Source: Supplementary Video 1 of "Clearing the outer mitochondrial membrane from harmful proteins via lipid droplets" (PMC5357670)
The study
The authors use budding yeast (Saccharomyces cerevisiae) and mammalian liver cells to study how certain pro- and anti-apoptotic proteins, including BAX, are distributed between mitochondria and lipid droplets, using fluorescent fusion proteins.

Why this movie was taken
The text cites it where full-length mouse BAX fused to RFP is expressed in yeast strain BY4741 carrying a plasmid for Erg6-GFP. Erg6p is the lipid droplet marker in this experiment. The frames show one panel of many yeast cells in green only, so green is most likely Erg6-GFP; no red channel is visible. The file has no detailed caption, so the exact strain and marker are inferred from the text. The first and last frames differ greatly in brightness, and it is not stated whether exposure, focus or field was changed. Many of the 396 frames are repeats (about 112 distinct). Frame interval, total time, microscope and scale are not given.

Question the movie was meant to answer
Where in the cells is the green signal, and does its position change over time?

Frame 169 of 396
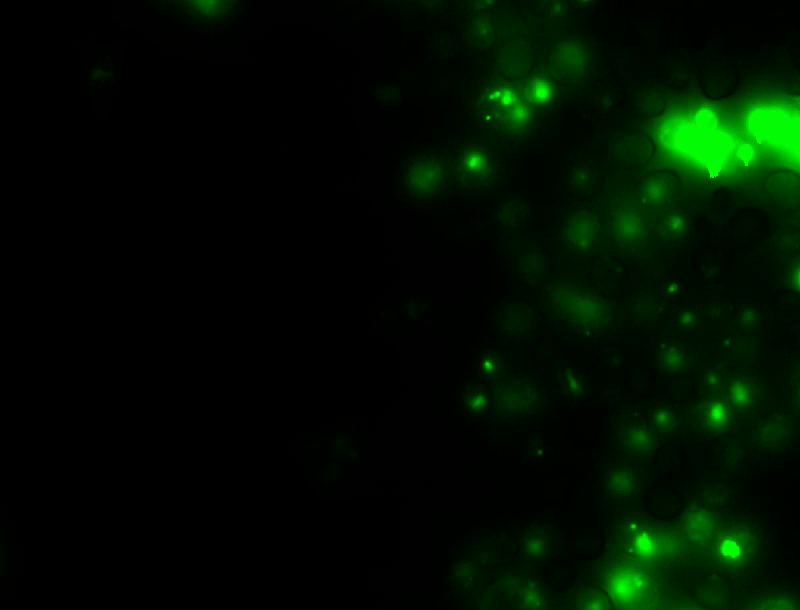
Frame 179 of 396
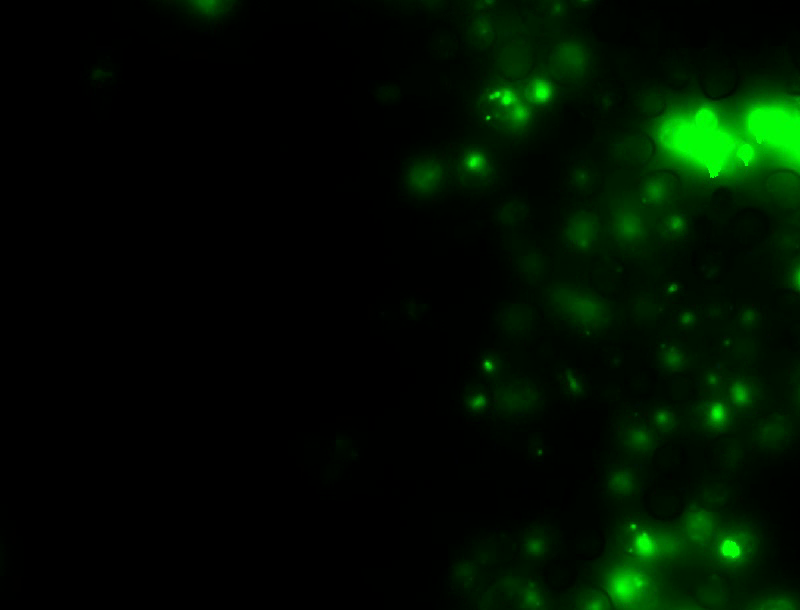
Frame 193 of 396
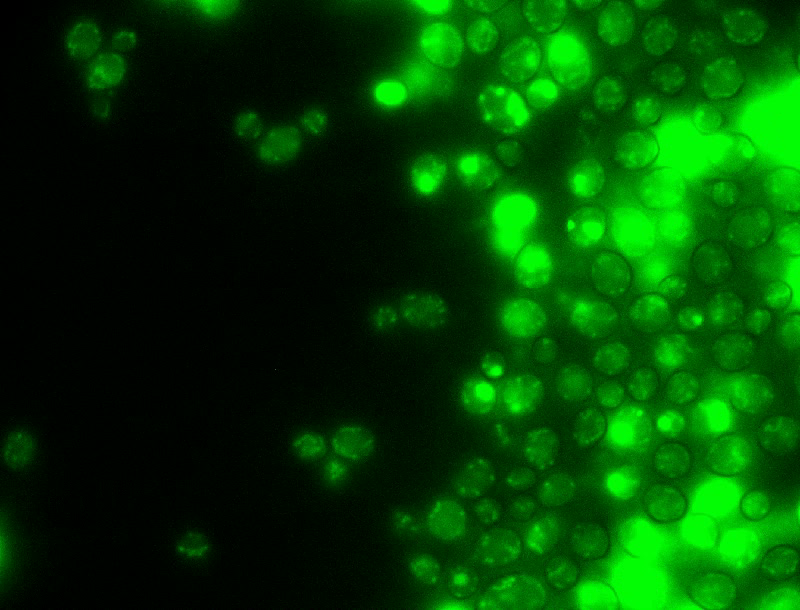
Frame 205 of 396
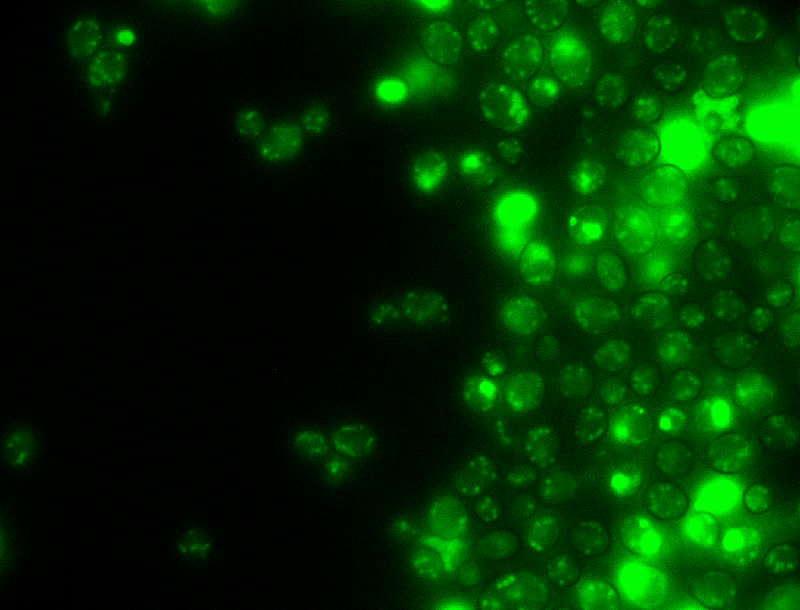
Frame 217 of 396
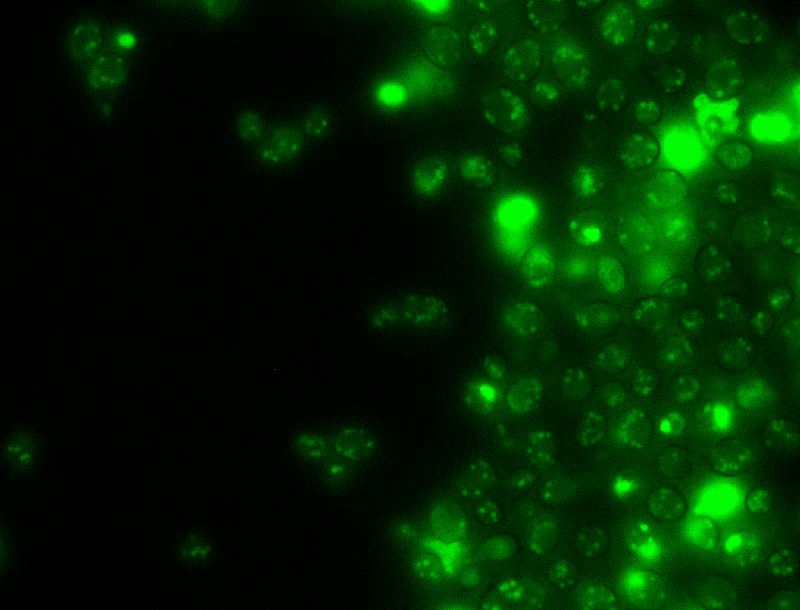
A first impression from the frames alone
Cell brightness rank order is scrambled at the jump, so the two halves may not report the same thing. Seen: at frame 188 the large edge oval and the isolated oval are essentially dark while other cells show clear compact bodies. At frame 193 both ovals are saturated, although many cells that were equally dark become only moderately bright. The pattern also changes, from one or a few compact bodies in a minority of cells to small dots, short strings and peripheral arcs in nearly every cell. Established: one gain or exposure change preserves rank order among unsaturated cells. Inference: a different filter, added autofluorescence, bleed-through of BAX-RFP, a long gap or a real change in those cells must contribute. Dots, strings and cortical arcs fit small droplets beside cortical ER, but yeast mitochondria can look the same, so reading the second half as Erg6-GFP droplets is less secure than in the first half. If that part includes another signal, comparing droplet positions between the halves is invalid.

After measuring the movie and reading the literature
Movie's imaging signal mix changes halfway through
Halfway through this yeast movie the brightness order of many cells changes in a way that turning up the exposure cannot produce, probably because the filter or the light was changed, so droplet positions in the two halves should not be compared.

What is missing comes first. Only the acquisition record, or single-tag and untagged cells imaged the same way, could say what was changed at frame 193. Neither is available, so the cause is untested.

What is seen: the movie is 33 images, each held for 12 frames, with one abrupt brightening after the sixteenth. The first reader said that the brightness order of cells is scrambled there. It is. Among 91 tracked cells, 203 of 3,422 clearly ordered pairs reverse across the step, against 2-10 of about 3,400 between neighbouring first-half images; 29 of 91 cells take part in five or more reversals, against none. Well-tracked cells give the same answer, 19 of 61 against 0 of 61. Rank correlation is 0.65, where simulated gain gives 0.98-0.99. The named ovals go from faint (14-22) to near saturation; they were not absent.

What goes against it: slow change elsewhere in the movie also reverses ranks, with 14 of 91 cells over images 10-16 and 15 of 91 over 20-25, and only 8 of 91 cells depart more than 1.5-fold from a single curve at the step. Coarse pixel rank stays at 0.84. The step is abrupt and larger, not unique in kind.

The field and the cells are the same, with no sign of a long gap. After the step most cells fade: 20 of 24 that had been bright and 46 of 61 others, no difference by mean value. Only local contrast separates them, 15 of 24 against 15 of 61, and this was a follow-up test. Peripheral dots and arcs become prominent. Only 6 of 91 cells are newly bright, and 3 of 6 keep over 70% of their mean.

My reading, at about 55%, is a filter or channel change shown in the same green. Same-filter imaging with stronger light, autofluorescence and focus shift is a serious rival at about 30%. The reader's idea that the halves may not report the same thing is supported; a long gap or real change in the cells is not; that the second half is the less secure droplet readout is not shown.

The passages I read cite the video only for mobile droplets, and list both filter blocks. Figure 5e shows the same strain in two channels, with merge colours that look opposite to the labels by eye. The only other movie has no step. What remains is a caution about this file, an artefact and not biology.

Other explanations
1. Same filter, longer exposure or stronger light, with autofluorescence or dead-cell signal and a focus shift mixed in (about 30%). For: general fading of 46 of 61 other cells, only a handful of newly bright cells (6 of 91), autofluorescence is substantial in yeast with weak reporters, and focus or drift alone reverses ranks over 6 images (14 of 91 cells). Against: 29 of 91 cells in one step against 0 of 91 in neighbouring first-half pairs.
2. Longer exposure, gain or display change alone (about 10%). For: abrupt brightening. Against: simulated rho 0.98-0.99 against 0.65 seen; monotone scaling cannot reverse ranks. It would need tracking errors, yet well-tracked cells still give 0.59.
3. Long gap or real change in the cells (about 3%). Against: clusters fit across the step, and the pair of bodies in the two-body cells is displaced by about 4-6 px.
4. Spliced different field (about 1%): cells match.
5. Light-driven conversion of a tag (about 1%): GFP can go green to red under 405 nm; it does not by itself explain filled ovals.

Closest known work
PMC5357670 (source; passages and Fig. 5 opened) is nearest: same strain in two channels, shared bodies and channel-specific signals; differs in that the movie's step is not mentioned in what I read.
PMC3917901 (opened, passages): yeast autofluorescence adds to GFP and must be unmixed; same principle, plate reader, no movie.
PMC4493561 (opened, passages): GFP green-to-red conversion by 405 nm; possible cross-channel source; not this system.
PMC9774836 (opened, passages): tag choice alters the pattern seen in yeast; different protein.
PMC7730393 (listing only): Erg6-GFP lipophagy in another yeast.
What is left as new: only the caution that this file changes signal mix at frame 193. No new biology.

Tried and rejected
First registration script failed, replaced by template matching. A second half restarting at time 1 was rejected: image 17 fits the positions of image 16, while early images are displaced by up to 20 px or more.
Withdrawn from my first report: that the first-half bodies as a class fade within about three images (11 of 24 halve) and that the new signal as a class resists bleaching (3 of 6 by mean). Four of 24 bright cells did not halve by image 25, and one got brighter.
The correlation of first-half brightness with later retention is -0.43 overall but only -0.20 to -0.28 in unsaturated cells. Glare from the crowd affects cell means, hence the contrast measure; it was added after the mean-value test failed, so it is a follow-up, not a planned test.
The roughly 30-fold rise in images 1-9 was not explained. Searches on vacuolar RFP and dead-cell fluorescence gave no direct match.

